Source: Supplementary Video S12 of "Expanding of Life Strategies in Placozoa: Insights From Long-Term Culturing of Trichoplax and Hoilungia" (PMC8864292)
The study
The authors keep four placozoan species (haplotypes H1, H2, H4, H13) for years in dishes with algae or rice grains, vary the food supply, and record body shape, behaviour, reproduction and regeneration.

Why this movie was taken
It is part of the description of round structures, called "spheres", seen in some animals of aging cultures. It shows Trichoplax adhaerens (Grell's strain H1, no genetic modification) in one transmitted-light view with no fluorescent marker. The large, flat, irregular body is the animal; the two dark-edged round bodies are the spheres. The small particles around them are probably culture algae and debris; the food alga is usually Tetraselmis marina. Exact culture age, any treatment, frame interval, playback speed and scale are not given, and no clock or scale bar is printed. About half of the frames are duplicates.

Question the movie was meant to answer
How do the animal and the two spheres look, and what, if anything, does each do over time in shape, position and contact?

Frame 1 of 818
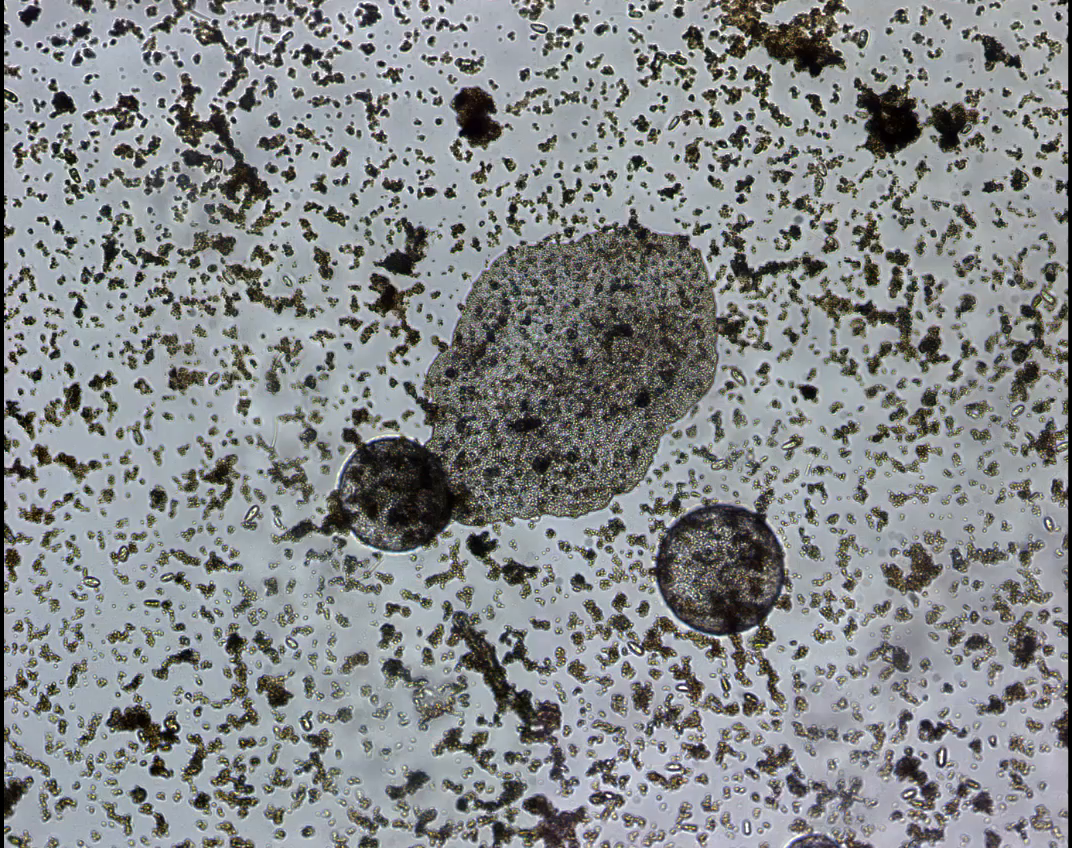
The flat animal is *Trichoplax*, a thin disc of cells with no muscles, synapses or gut. In other work, beating cilia on its lower epithelium carry it over the substrate, and gland and lipophil cells there release enzymes that digest algae outside the body. Fiber cells lie between this layer and the thin upper epithelium, and contractile epithelial cells let the outline change without a fixed front or back.

Here the animal is spread flat, thin enough to transmit light through its fine cellular grain, with a gently lobed margin and no fold, hole or constriction. It lies among abundant particles, probably algae and debris, so food may not be scarce. The dark spots across the body could be pigmented or food-derived inclusions, or clumps beneath or on it.

The two spheres have smooth, taut outlines and a similar grain, consistent with placozoan tissue closed around a rounded interior. Their dark rims partly reflect light refracted by a curved body. One abuts the animal's margin with clumped material at the junction; the other is separate. A still cannot show whether the first is attached, budding off or merely touching. The movie can test this: if the animal glides away, does that sphere follow, and do spheres move or change shape themselves?

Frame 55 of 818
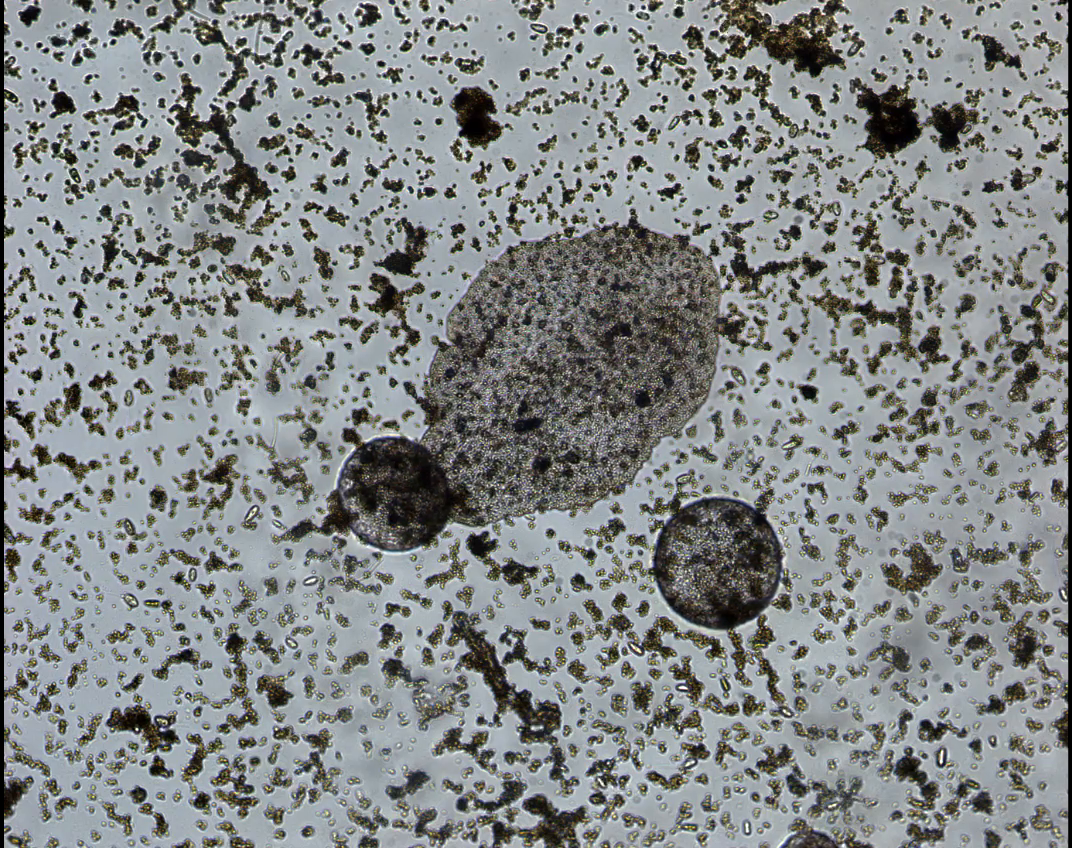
The animal is reshaping its margin slightly without gliding away. Its lower edge facing the free sphere draws in while the opposite upper corner rounds out and advances a little. The contractile epithelia and the cilia pulling on different parts of the disc are probably both involved, but cilia are not resolved here. The largest dark spots keep their places relative to the surrounding particles as the edge shifts, which slightly favours clumps lying beneath the body, although the central tissue may simply be still.

The free sphere creeps about a twentieth of its diameter off its particle trails, up to a clump at its upper rim. Most of its dark patches stay fixed to the substrate while the outline moves over them, so they are probably algal clumps seen through the translucent body and do not show whether it rolls. Surface cilia could drive it, but so could gentle flow: a third rounded body at the field's edge first shifts the same way, then begins to draw back while the free sphere keeps going, which argues weakly against flow. Neighbouring particles stay put, so this is not stage drift. The sphere touching the animal keeps its position and contact, leaving the attachment question open because the animal has not pulled on it.

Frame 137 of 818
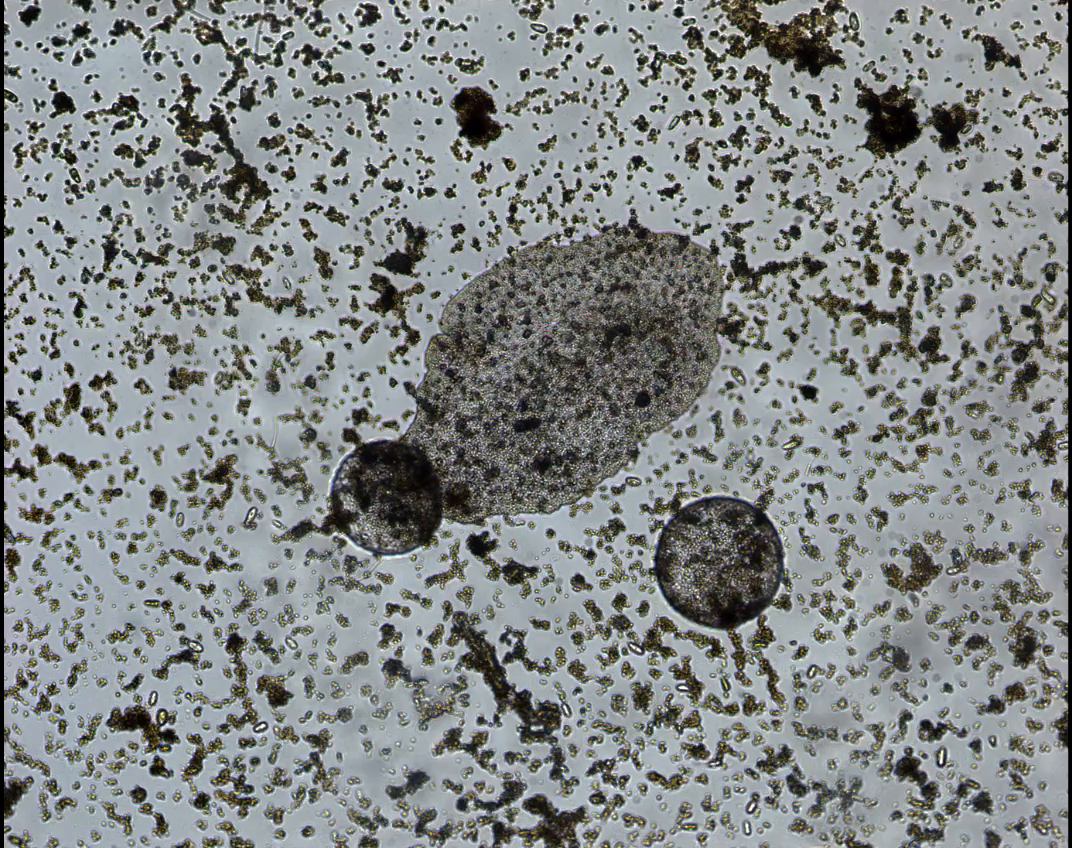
The animal is stretching along the axis between the touching sphere and its opposite corner. Its margin advances beside that sphere and at the far corner, while shallow indentations deepen on both flanks. Beneath this modest outline change, the fine tissue grain slides toward the touching sphere over the fixed dark spots, most near that sphere, so these are clumps under the disc and the animal is already creeping across them. Ciliary traction with uneven contraction of the epithelia could produce this.

The touching sphere has now moved slightly outward, and it uncovers more of the junction clump, which stays put. That clump is therefore probably debris stuck to the substrate rather than a tissue stalk. On the outer side the sphere begins to ride over another fixed clump. Many of its dark patches likewise stay with the substrate, but its fine grain moves outward slightly farther than its outline, as the upper wall of a slowly turning ball would. The advancing margin may be nudging or rolling it, but its own cilia or a hidden tissue link remain possible.

The free sphere barely moves and stays round, while the third body leaves the field. Their different behaviour weakens the earlier idea of a shared gentle flow, though it does not prove that the spheres propel themselves.

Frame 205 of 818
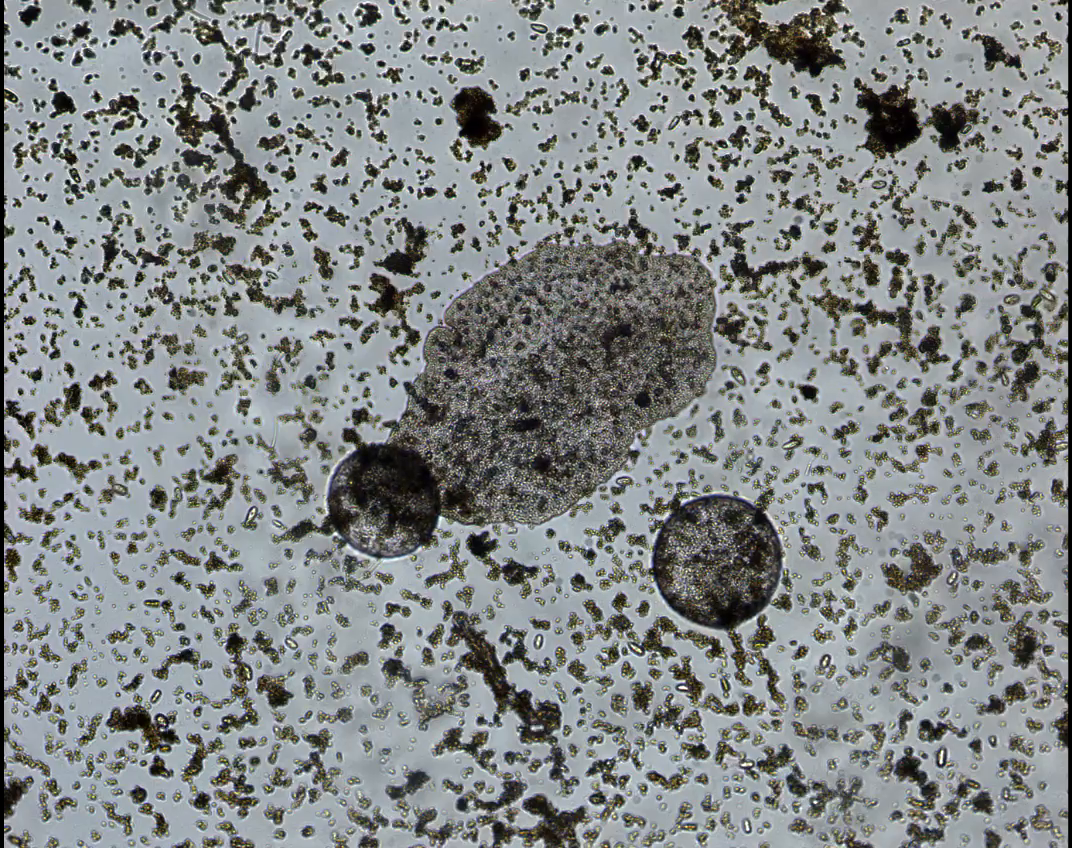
The animal is shifting its body slightly toward the touching sphere. The far corner, which had been advancing, now draws back and leaves a clump outside the margin, while tissue spreads along the flank beside the sphere and the edge facing the free sphere bulges outward again. The interior takes part: its fine grain slides toward the sphere and the lower edge by about a sixth of the touching sphere's diameter, over dark clumps that stay fixed. This is slow gliding, probably from a weak bias in ciliary traction, with contractile epithelia reshaping the edge.

The touching sphere moves only very slightly, outward and along the margin. Its far side now looks paler and the half nearer the animal darker, but much of that pattern is fixed debris seen through it as it overruns the clump on its outer rim. Its fine grain still creeps outward, so slow turning remains likely, driven by its own cilia or by the animal's margin. The free sphere stays put, and its dark patches hold their places on the substrate. Both spheres stay round. Because the animal moves toward the touching sphere, attachment remains untested.

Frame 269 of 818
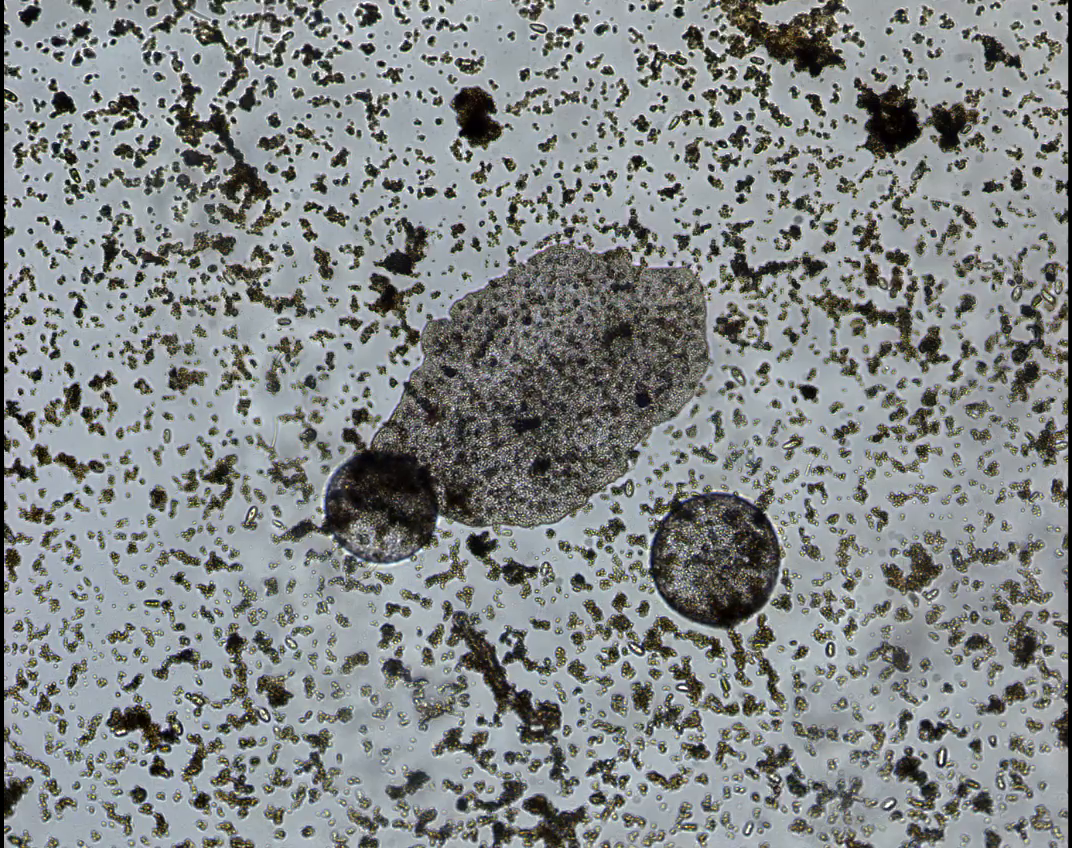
The animal continues its slow shift toward the touching sphere, now with a clearer trailing side. The far end draws back and a notch forms in its upper margin, while the flank beside the sphere fills its former indentation. The interior tissue again slides about a sixth of a sphere diameter over the fixed clumps, but the tissue next to the notch lags. Uneven ciliary traction with local contraction of the edge epithelia would explain this, and the notch may mark tissue that is contracting or briefly held at the substrate.

The advancing flank spreads past an elongated clump that had stuck out from its margin, and the clump keeps its place and remains visible through the thin disc. This shows directly that at least some dark spots are material covered by the animal, potentially within reach of its digestive lower epithelium, though no digestion is visible.

The touching sphere edges outward again. Its paler side is more distinct, partly because it now lies over substrate with little debris, while the clumps it covers stay fixed. Movement in step with the advancing margin favours pushing, but a tissue link remains possible. The free sphere scarcely shifts, and both stay round.

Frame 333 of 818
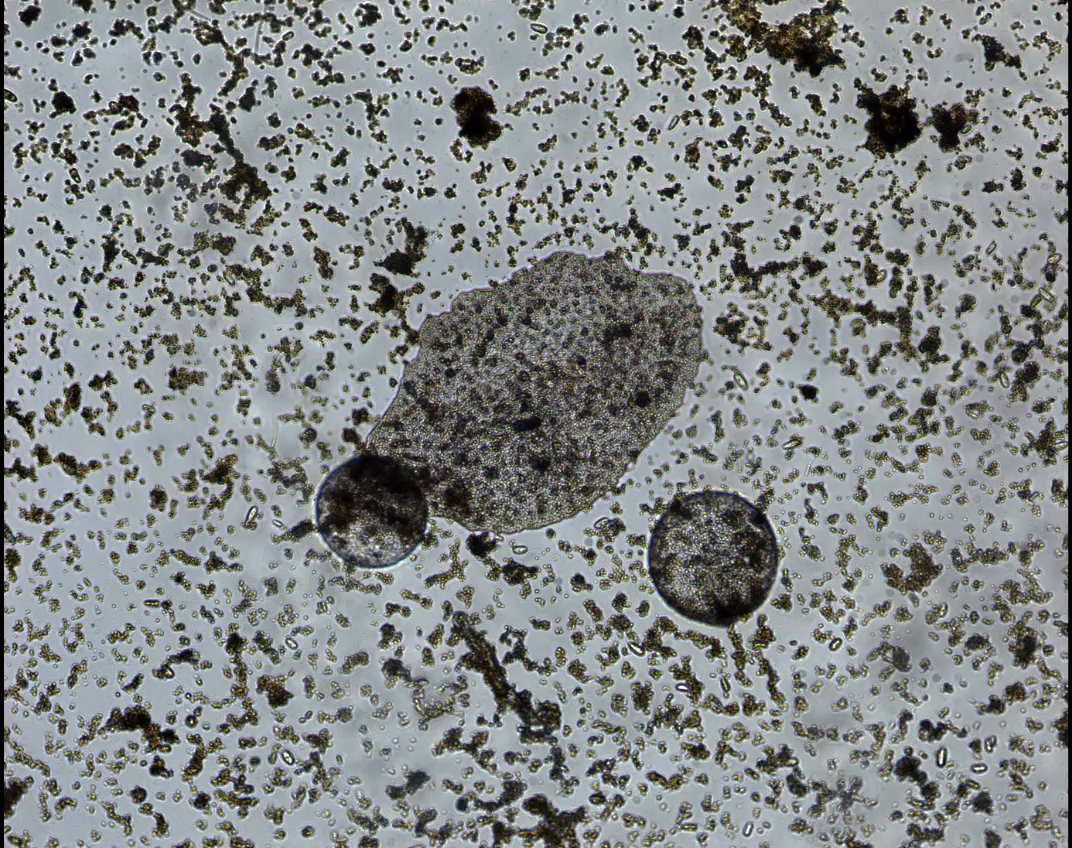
The animal keeps shifting its body slowly toward the touching sphere while its outline becomes smoother. The far end draws in and its upper notch becomes shallower, so the notch was a temporary deformation of the edge, probably local contraction or adhesion, and not the start of fission. The lower margin creeps outward beside the sphere. Central and lower tissue still slides over the fixed clumps, but tissue along the upper flank has stalled or begun to move back, so the disc is no longer gliding as one sheet.

The touching sphere travels outward a little faster than before, about a tenth of its diameter, and slides fully over the fixed clump that had marked its outer rim. That clump now shows through as a dark patch in the formerly pale outer side, so the new patch is not itself evidence of turning. The sphere stays in contact as the animal's margin extends after it, and the junction clump remains behind. Pushing, a tissue link, or the sphere's own cilia could each explain this, since the pair has not been pulled apart.

The free sphere moves only slightly. Nearby elongated, translucent cells, possibly diatoms, glide in different directions, which argues against one shared current moving everything.

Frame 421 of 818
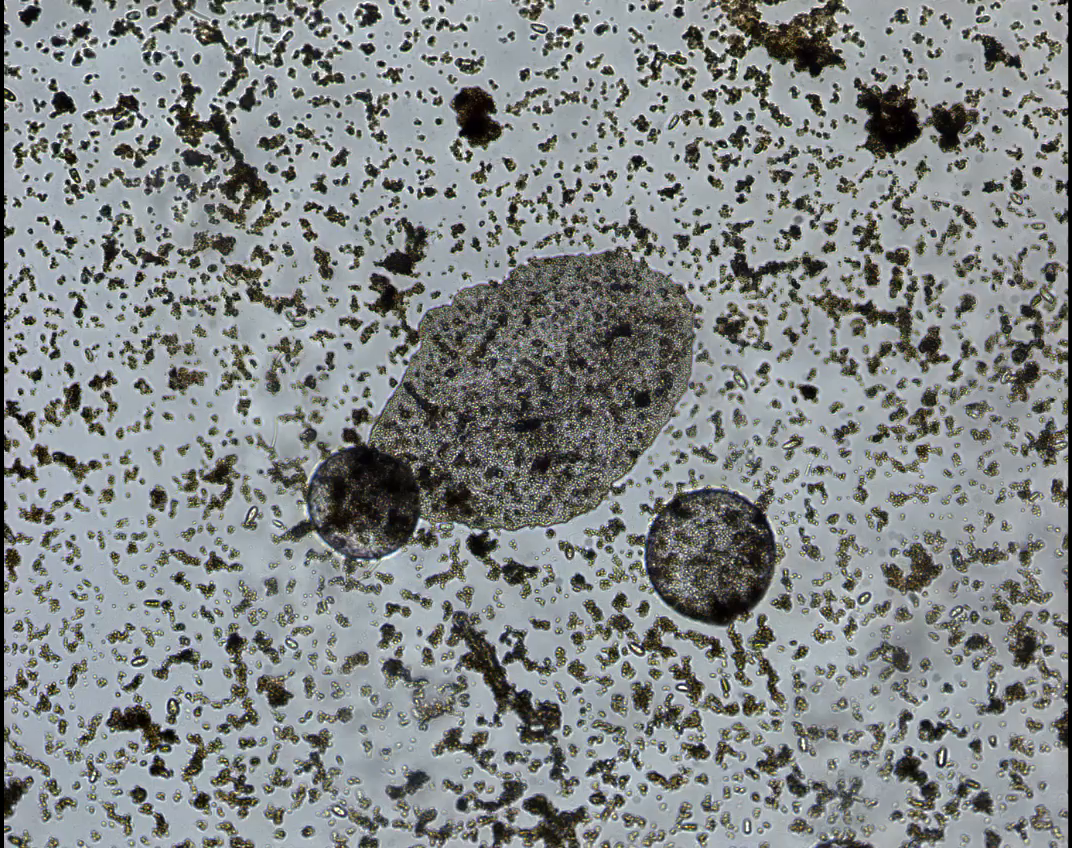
The animal has stopped advancing as a sheet, and its interior tissue now circulates. The central and upper grain reverses and slides back toward the far end by about a sixth of the touching sphere's diameter, while tissue along the lower flank still moves toward that sphere and tissue beside the sphere moves up along the margin. The outline hides most of this: the far end draws in, the upper shoulder smooths and the body rounds up. Regionally different ciliary traction, or rotation in place, could do it. In other work, central cells of feeding *Trichoplax* make slow elliptical churning movements (PMC4558020), but no algal lysis is visible here.

The touching sphere slides around the animal's edge more than it is driven straight away, with most of the sideways move in one quick step early in the interval. It goes the same way as the neighbouring tissue, so the animal's edge may be dragging or rolling it; its own cilia or a flexible link remain possible. Its fine grain moves outward, but its larger dark patches are mostly fixed clumps seen through it. The animal keeps contact, spreading over more of the junction clump.

The free sphere barely shifts, and both spheres stay round. A rounded body comes into view at the field's edge near where the third one left, so it may have moved out and back by itself.

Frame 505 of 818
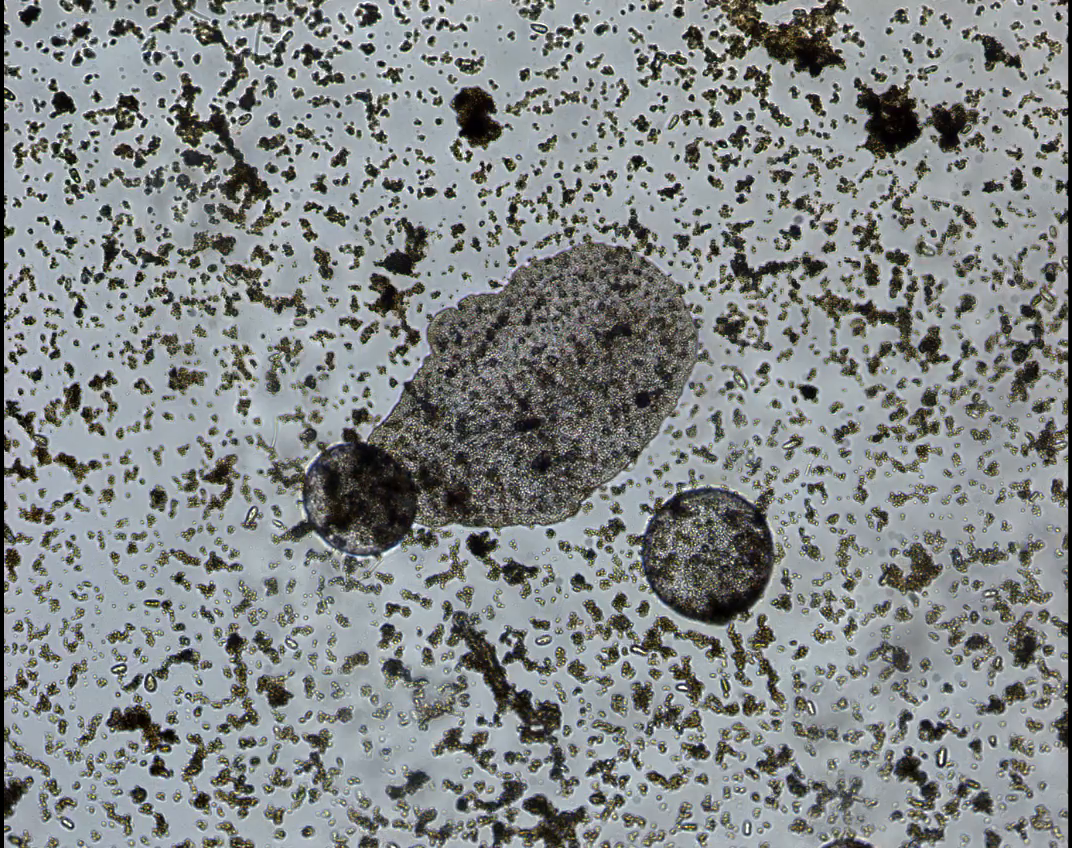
The animal now narrows across its middle and lengthens again toward its far end. The upper flank draws in gradually, leaving a small rounded lobe between notches, and the lower flank facing the free sphere retreats slightly. The far end, previously withdrawing, pushes outward past its old margin, while the end beside the touching sphere scarcely moves. Central tissue slides only a little farther toward the far end over the fixed clumps, so the reversed flow is slowing and most of this change is reshaping. Flank contraction combined with ciliary traction at the far end would explain it. In other work, *Trichoplax* upper epithelial cells contract very fast and re-expand (PMC8639732), but single cells are not resolved here. The notches need not mean fission, since an earlier one smoothed out.

The touching sphere travels only about a twentieth of its diameter, while its fine grain continues to creep outward, consistent with slow turning. The margin beside it does not withdraw, so the far end's advance does not test attachment. The free sphere shifts very slightly, over dark patches that stay fixed to the substrate. The rounded body at the field's edge remains in view. Both full spheres stay round.

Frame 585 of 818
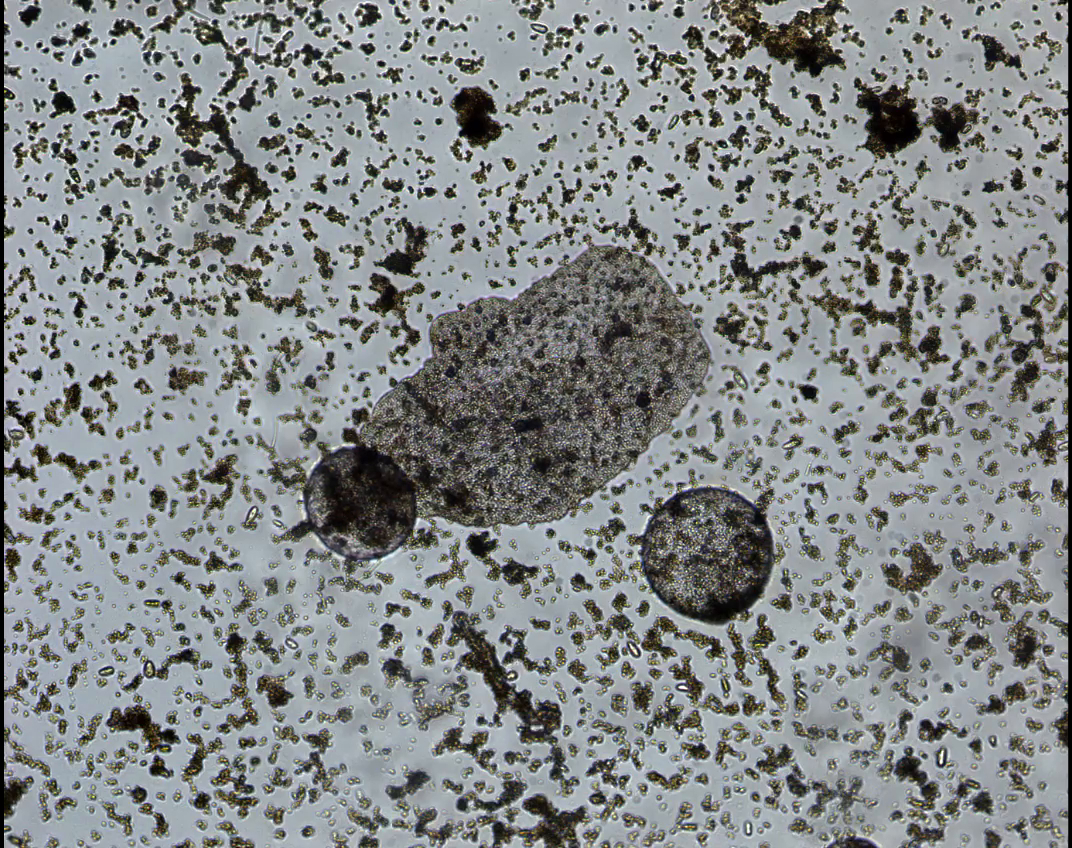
The animal is refilling the flank it had just narrowed, so that constriction was another reversible change of shape and not the start of fission. Tissue spreads outward along the upper flank between the touching sphere and the small lobe, most clearly late in the interval, while the notch beyond the lobe becomes shallower. The far end's upper shoulder flattens as its side corner pushes outward. Different regions of the disc move in different directions over the fixed clumps: central and lower tissue slides toward the touching sphere again, tissue near the lobe moves toward the far end, and far-end tissue moves toward the lower flank. The ciliated lower epithelium is therefore probably pulling unevenly, giving a partly circular flow with little net departure.

The large clumps under the disc stay put. One near the far end changes from a compact bar toward an arc, probably because the tissue above it is sliding.

The touching sphere barely travels, slipping slightly back along the margin, even as tissue spreads beside it, which weakens simple pushing. Its fine grain still moves outward, which fits turning nearly in place. The free sphere stays still apart from a minute shift, with its visible patches fixed to the substrate. Both remain round, and attachment is still untested.

